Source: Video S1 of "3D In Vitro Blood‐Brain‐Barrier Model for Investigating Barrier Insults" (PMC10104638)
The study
The authors build a human-cell blood-brain-barrier chip with transparent electrodes, so that barrier electrical resistance and live images can be recorded together. Human cerebral microvascular endothelial cells (hCMEC/D3) line a flow channel on one side of a porous membrane; human pericytes and astrocytes in hydrogel are on the other side. They test how the barrier responds to insults.

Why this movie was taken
It films the endothelial layer during oxygen-glucose deprivation (OGD), used to mimic ischemia. After 4 days of endothelial culture, medium was changed to glucose-free DMEM and the stage chamber flushed with 95% N2, 5% CO2 at 37 °C. Blue: nuclei (Hoechst). Red: F-actin (SiR-actin). Green: Image-iT Green Hypoxia Reagent, a dye that reports low oxygen in cells. Single panel, live spinning-disk confocal, 40× water objective, one image every 2 min; printed clock (h:min:s) runs from 00:00:00 to 00:56:00. Scale bar 50 µm. The exact delay between OGD onset and time zero is not stated.

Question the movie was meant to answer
Do the hypoxia signal, the actin cytoskeleton and the shape of the endothelial cells change during about 1 h of OGD, and if so, when and where?

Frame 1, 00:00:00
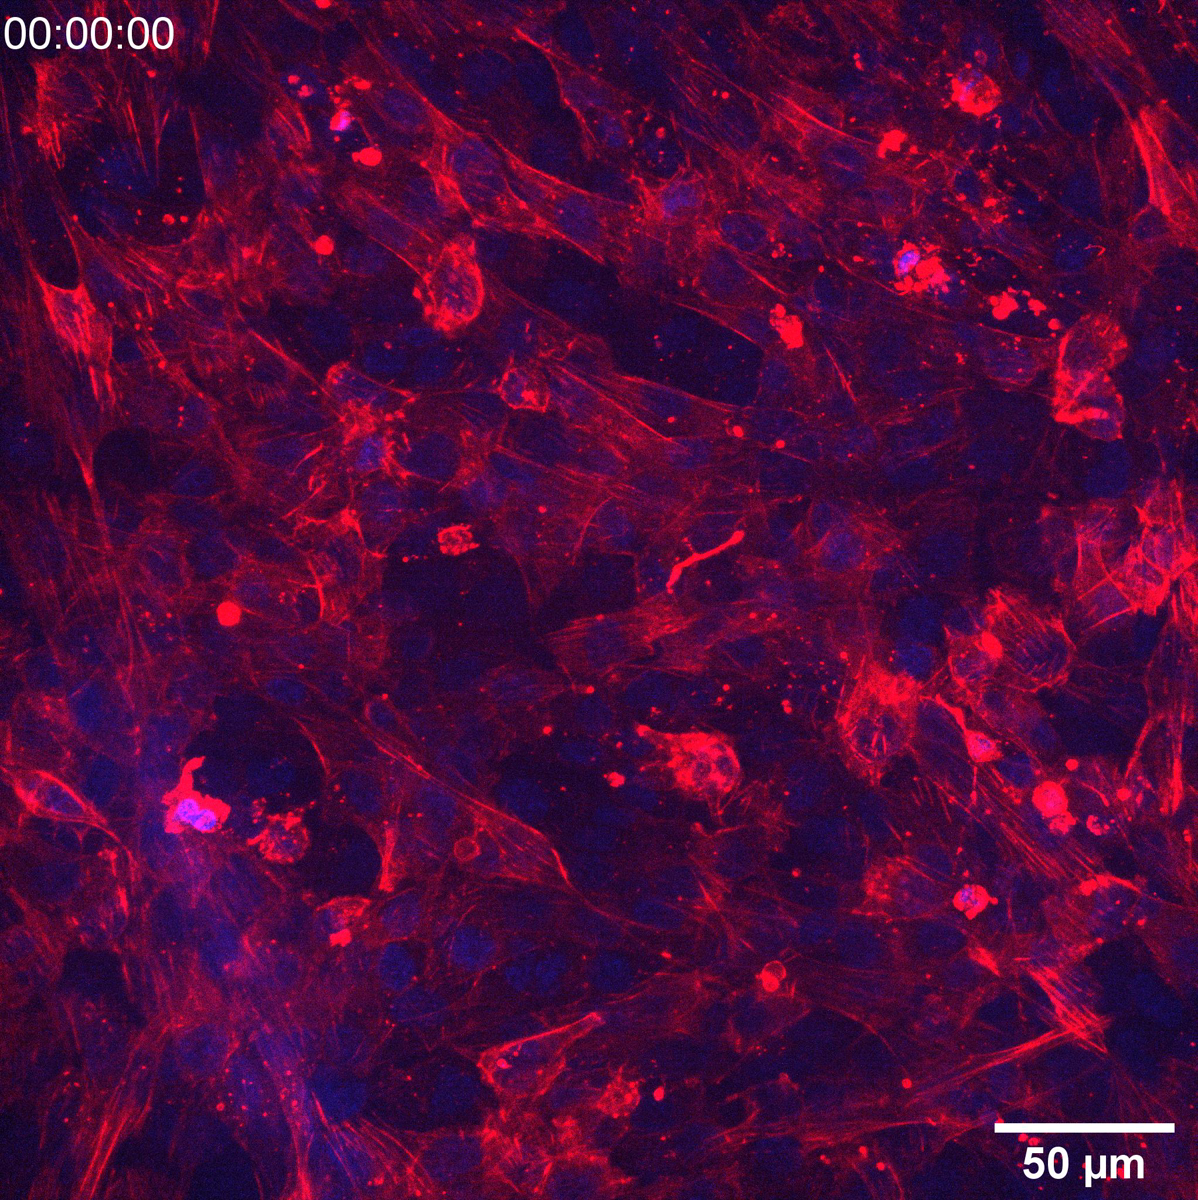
The filmed cells are hCMEC/D3 brain endothelial cells, the layer that would separate blood from brain. In a working barrier, tight and adherens junctions seal neighbouring cells, and cortical actin anchors those junctions while contractile stress fibres pull on them. Actin turnover and junction upkeep both cost ATP, which cultured endothelium makes largely by glycolysis. Removing glucose and oxygen together therefore tests how long the cells can maintain their cytoskeleton and contacts. The hypoxia dye should light up as intracellular oxygen falls.

At this moment the cells show no hypoxia signal, only faint ghosts of nuclei and fibres in that channel. Oxygen may still be above the dye's threshold, the dye may not yet have reacted, or the recording may not be capturing it. Most cells are spread, with oval nuclei and many long SiR-actin-labelled stress fibres running together across neighbours. The layer is uneven, however: some cells are compact and actin-rich, others have very little F-actin, and several sharply bordered dark patches could be gaps or thin, actin-poor cells. Junctions are unlabelled, so sealing cannot be judged. A few shrunken bodies with bright, condensed nuclei, along with scattered actin-positive fragments, suggest that some cells were already dying. Because OGD onset is not stated, this damage may predate the insult.

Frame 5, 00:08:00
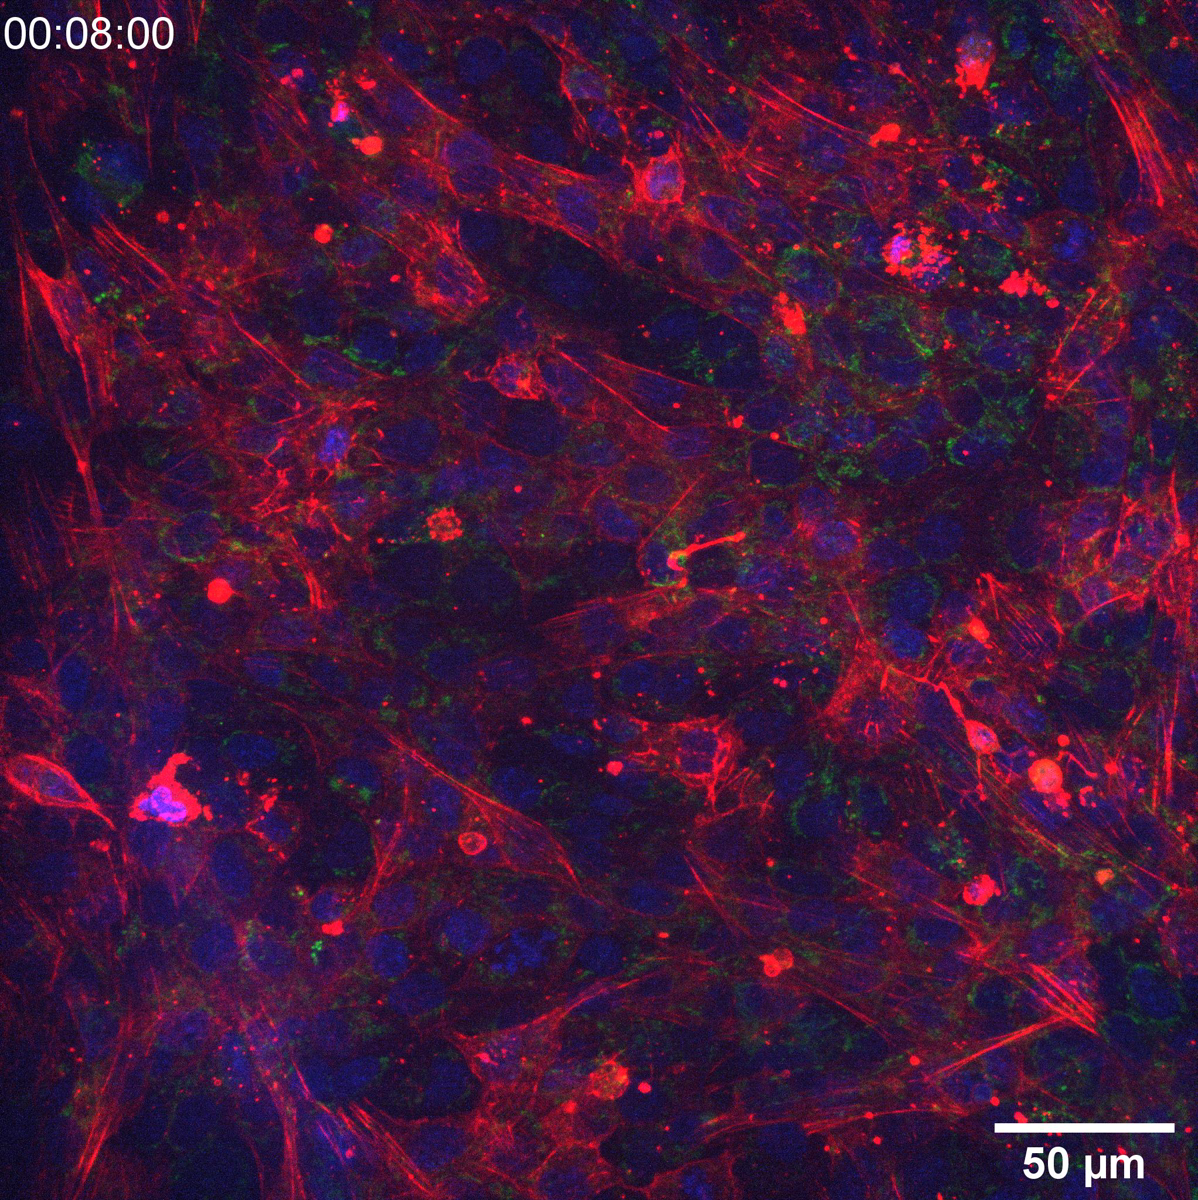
The endothelial cells already carry reacted hypoxia dye, but the movie cannot time when their oxygen fell. Between 2 and 4 min even the darkest areas roughly double in brightness, and afterwards the signal only creeps upward, so this step is probably a recording or display change and dye product may have been there earlier. At 4 min granules and threads ring about 86% of nuclei, and by 8 min about 95%. They may mark mitochondria, though no organelle marker confirms this. One cluster with little F-actin is brightest, so oxygen consumption or dye loading probably differs between cells.

Several patches I called possible gaps contain nuclei and hypoxia signal, so at least those hold thin, actin-poor cells.

F-actin is reorganising unevenly. Some compact cells, including an adjoining pair beside the bright cluster, progressively lose their thick actin shells, leaving thin fibres, whereas another cell rounds up with a brighter rim. Falling ATP could do this, but so could cell spreading or the focus shift suggested by crisper nuclei.

In two cells, and probably a third at the edge of the field, chromatin clumps by 8 min, so they are probably entering mitosis.

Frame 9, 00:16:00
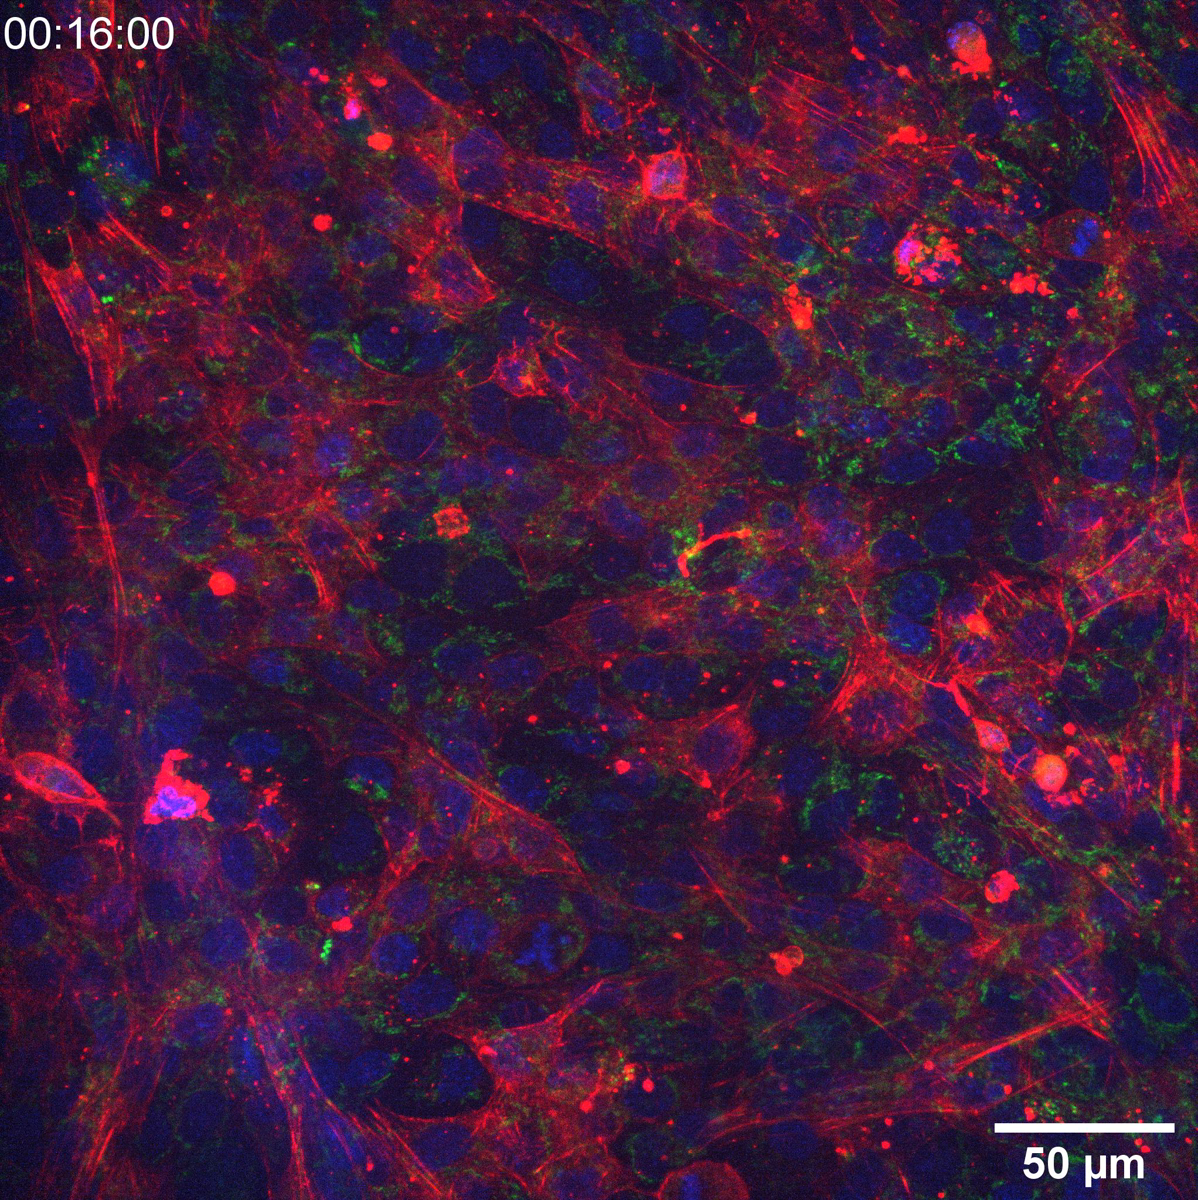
Hypoxia-dye product keeps building up in the endothelial cells, gaining about 30% around nuclei from 8 to 16 min, by when essentially every nucleus has some. The reaction is irreversible (PMC12006948), so this rise means oxygen stays low enough to drive it, not necessarily that oxygen is still falling. The signal is still uneven, and its granules and short threads around nuclei still fit mitochondria. Dark, sharply bordered patches again contain nuclei and signal, so they are actin-poor cells more than holes.

The actin change is selective. One compact cell loses its thick peripheral bundles mainly between 8 and 12 min, leaving a smooth outline, and a nearby actin-rich cluster fades similarly. Thick stress fibres persist, but the thin parallel ones become fewer. Local disassembly could explain this; nuclei are still sharpening, however, so the focus may have moved away from basal fibres.

Mitosis advances in three cells. One gathers its chromosomes into a bar by about 10 min, another pulls its clumps into a branched, not yet aligned array, and a rounded cell at the field's lower edge holds a plate-like bar from about 12 min. ATP has therefore not collapsed everywhere.

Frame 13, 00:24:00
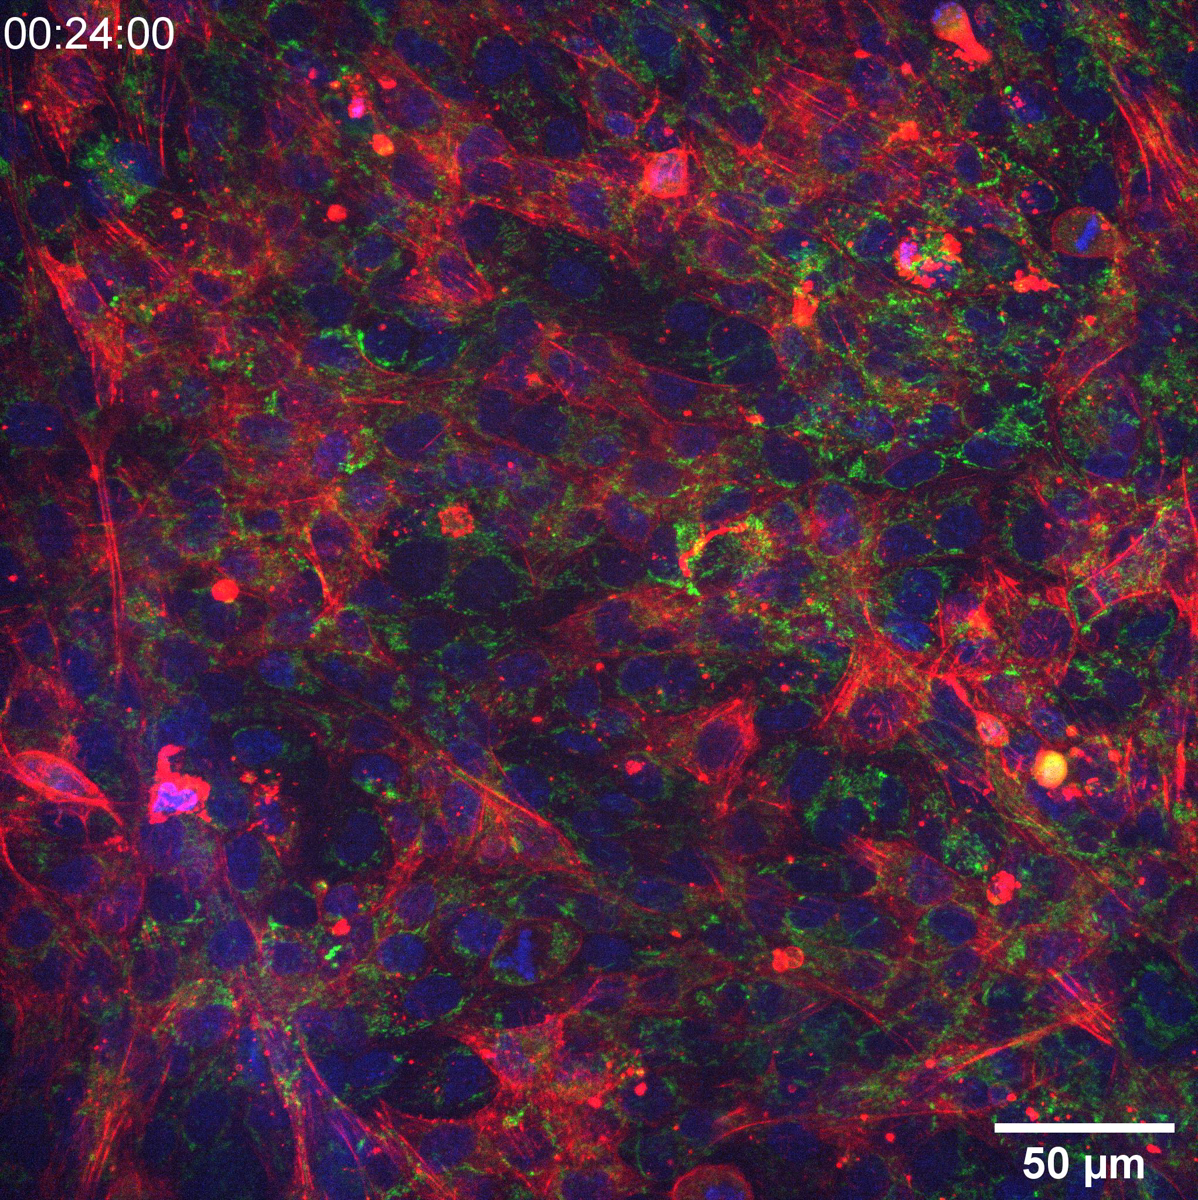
The hypoxia dye now reacts faster throughout the endothelial layer, gaining about 37% around nuclei from 16 to 24 min and roughly doubling its earlier rate from about 20 min. Nearly all cells were already labelled, so this is brightening everywhere more than spread to new cells. Deeper hypoxia could drive it, as could slower-acting changes in the cells' reducing enzymes. One rounded body, dye-positive for several minutes, keeps brightening and may be a dying cell.

Actin remodelling stays local. A compact cell loses its bright spikes between about 18 and 24 min while its nucleus looks broader, so it is probably flattening into the layer, not simply losing actin. The thin stress fibres are sparser than at the start, with focus still a possible cause, but thick bundles persist, so contractile actin has not collapsed layer-wide.

The first mitotic cell rounds up around a compact metaphase-like plate, while the second holds a plate with a side arm of unaligned chromosomes, so it is probably in prometaphase. The lower-edge cell's plate looks broad at 24 min, probably because it tilts. Spindle assembly needs energy, so these cells evidently keep usable ATP.

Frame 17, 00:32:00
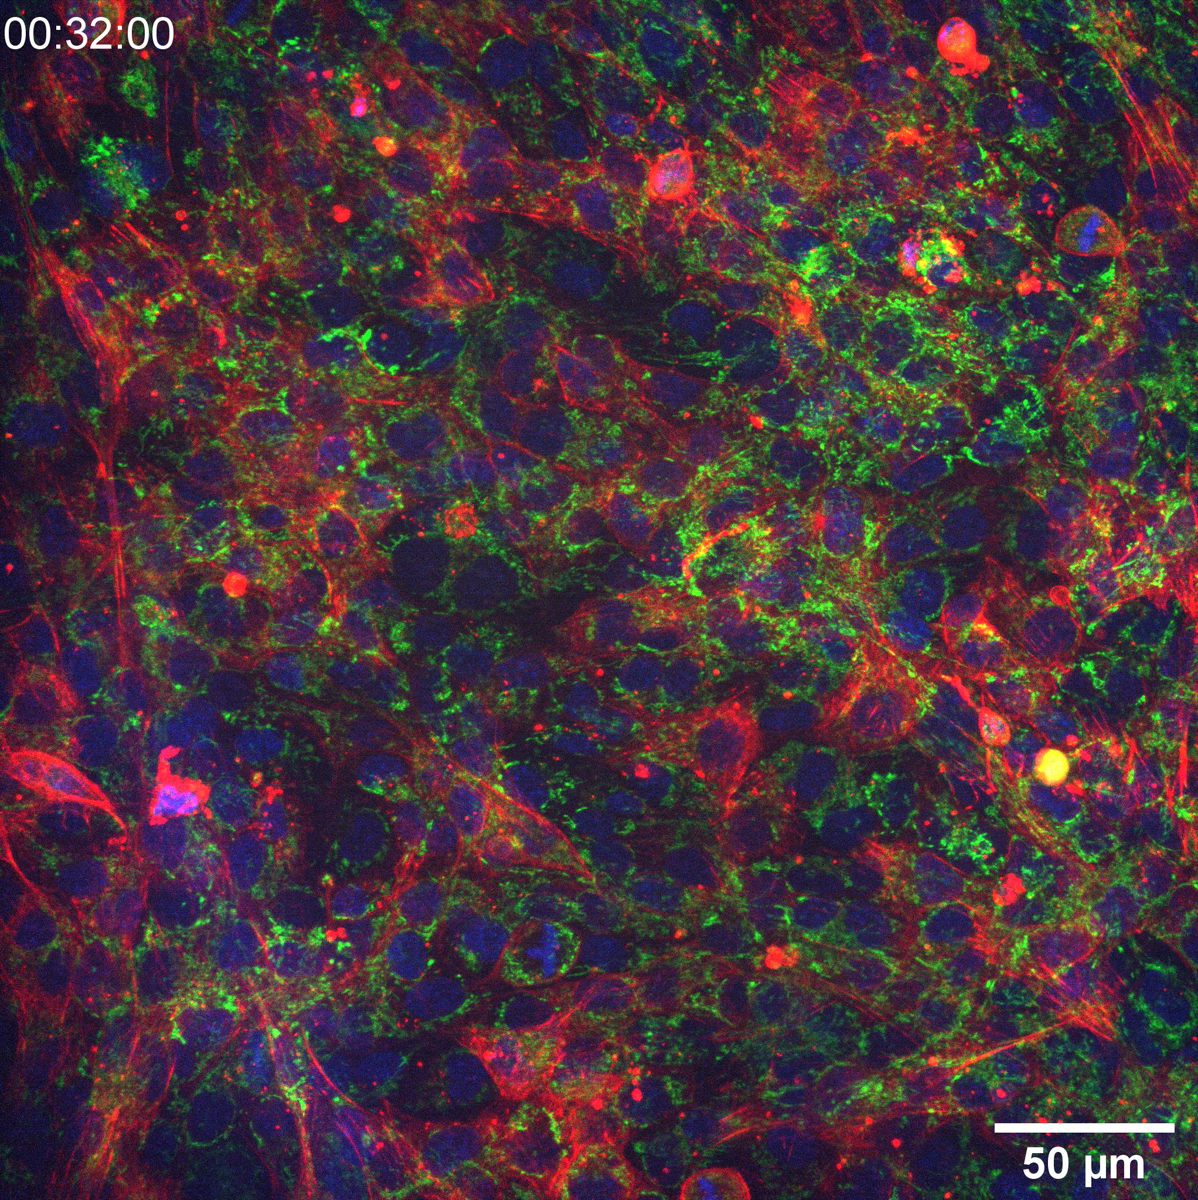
The endothelial cells keep converting the hypoxia dye at a steady, faster pace: product around nuclei rises about as much from 28 to 32 min as from 24 to 28 min, filling granules and threads and staying strongest in the early bright cluster. Sustained low oxygen is enough to explain this, because the product accumulates. Cells with little F-actin are not consistently the brightest, so low F-actin does not set which cells react.

The actin response remains cell by cell. A teardrop-shaped cell draws in its tail and becomes a rounder, actin-bright body with a side lobe, probably by cortical contraction before detachment or death. A fan-shaped cell's stress fibres dim between 30 and 32 min, but F-actin signal dips about 7% across the whole layer in that same interval, so focus or illumination explains it better than disassembly. Thick bundles persist, and no clear new gap opens.

The first mitotic cell holds its metaphase plate, the lower-edge cell shows a narrow bar again by 30 min, and the second cell draws most chromosomes into a bar with a shrinking side arm. None enters anaphase.

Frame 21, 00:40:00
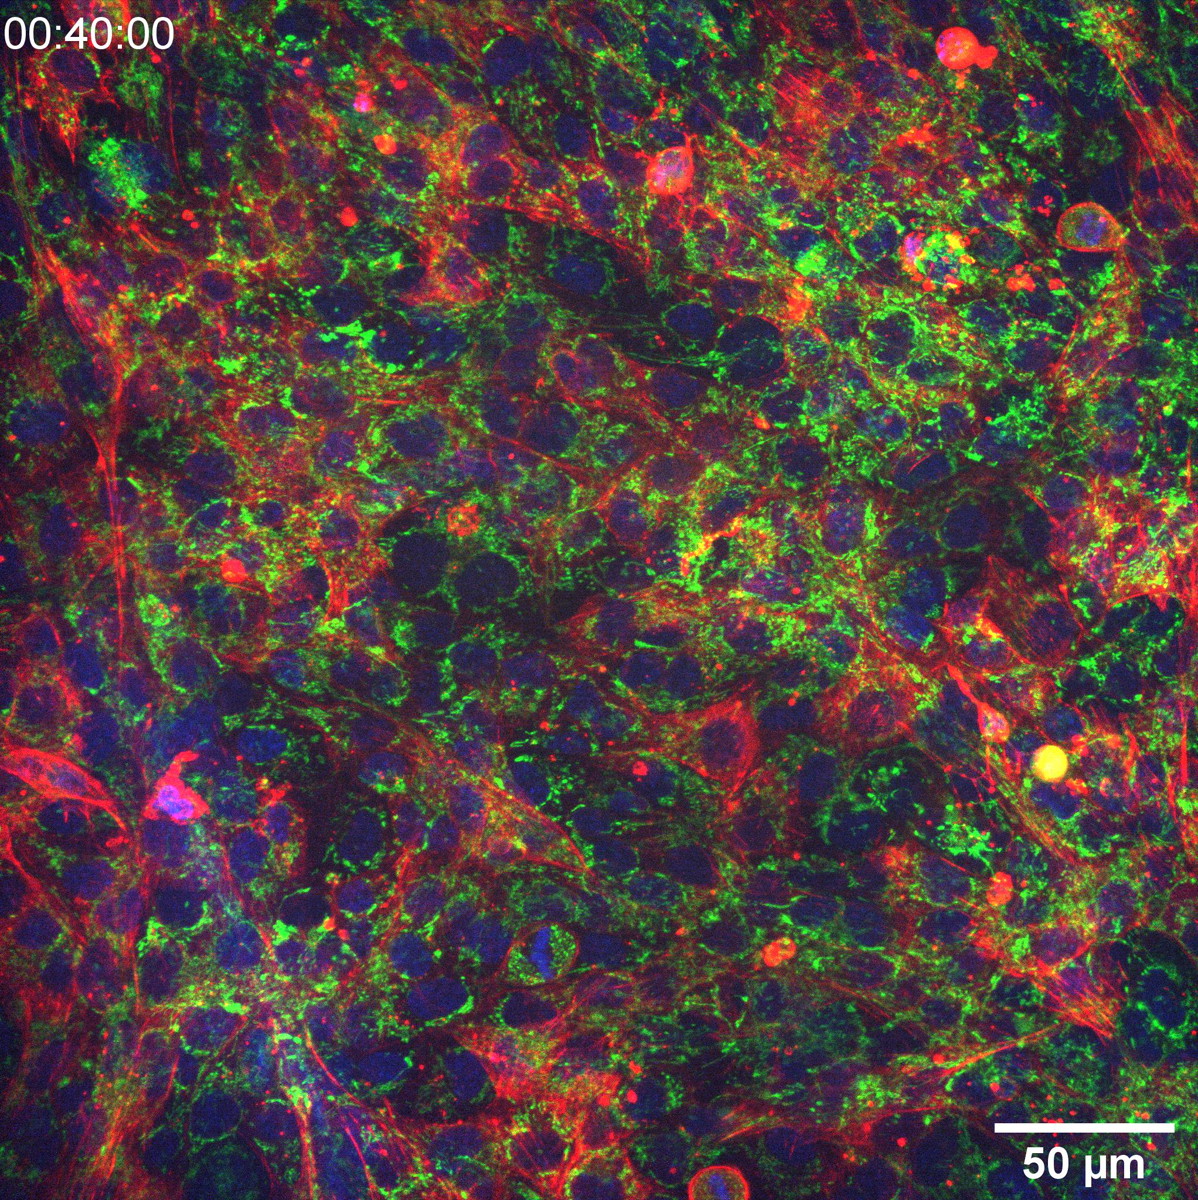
A dividing endothelial cell starts to pull its chromosomes apart under OGD. The first mitotic cell still holds one tight plate at 38 min, and at 40 min two fainter parallel bands lie either side of its old position, the look of early anaphase. It had held a plate for about 30 min, so enough usable energy remained to satisfy the spindle and split the chromatids.

The second mitotic cell gathers its last stray chromosomes into a narrow plate by about 38 min, despite brightening dye around it; by 40 min that plate begins to bend. The lower-edge cell still holds its bar.

The hypoxia dye gains about a quarter from 32 to 40 min, in granules and threads around nuclei throughout the layer. Such cumulative labelling fits sustained low oxygen but cannot show whether oxygen is still falling.

The actin framework largely holds. F-actin signal across the layer recovers at 34 min, so the dip at 32 min was not disassembly, and the fan-shaped cell's fibres brighten at 36 min and dim again by 40 min. Thick bundles persist and no new gap is evident. The shrunken, actin-bright cells with condensed chromatin keep nearly the same size.

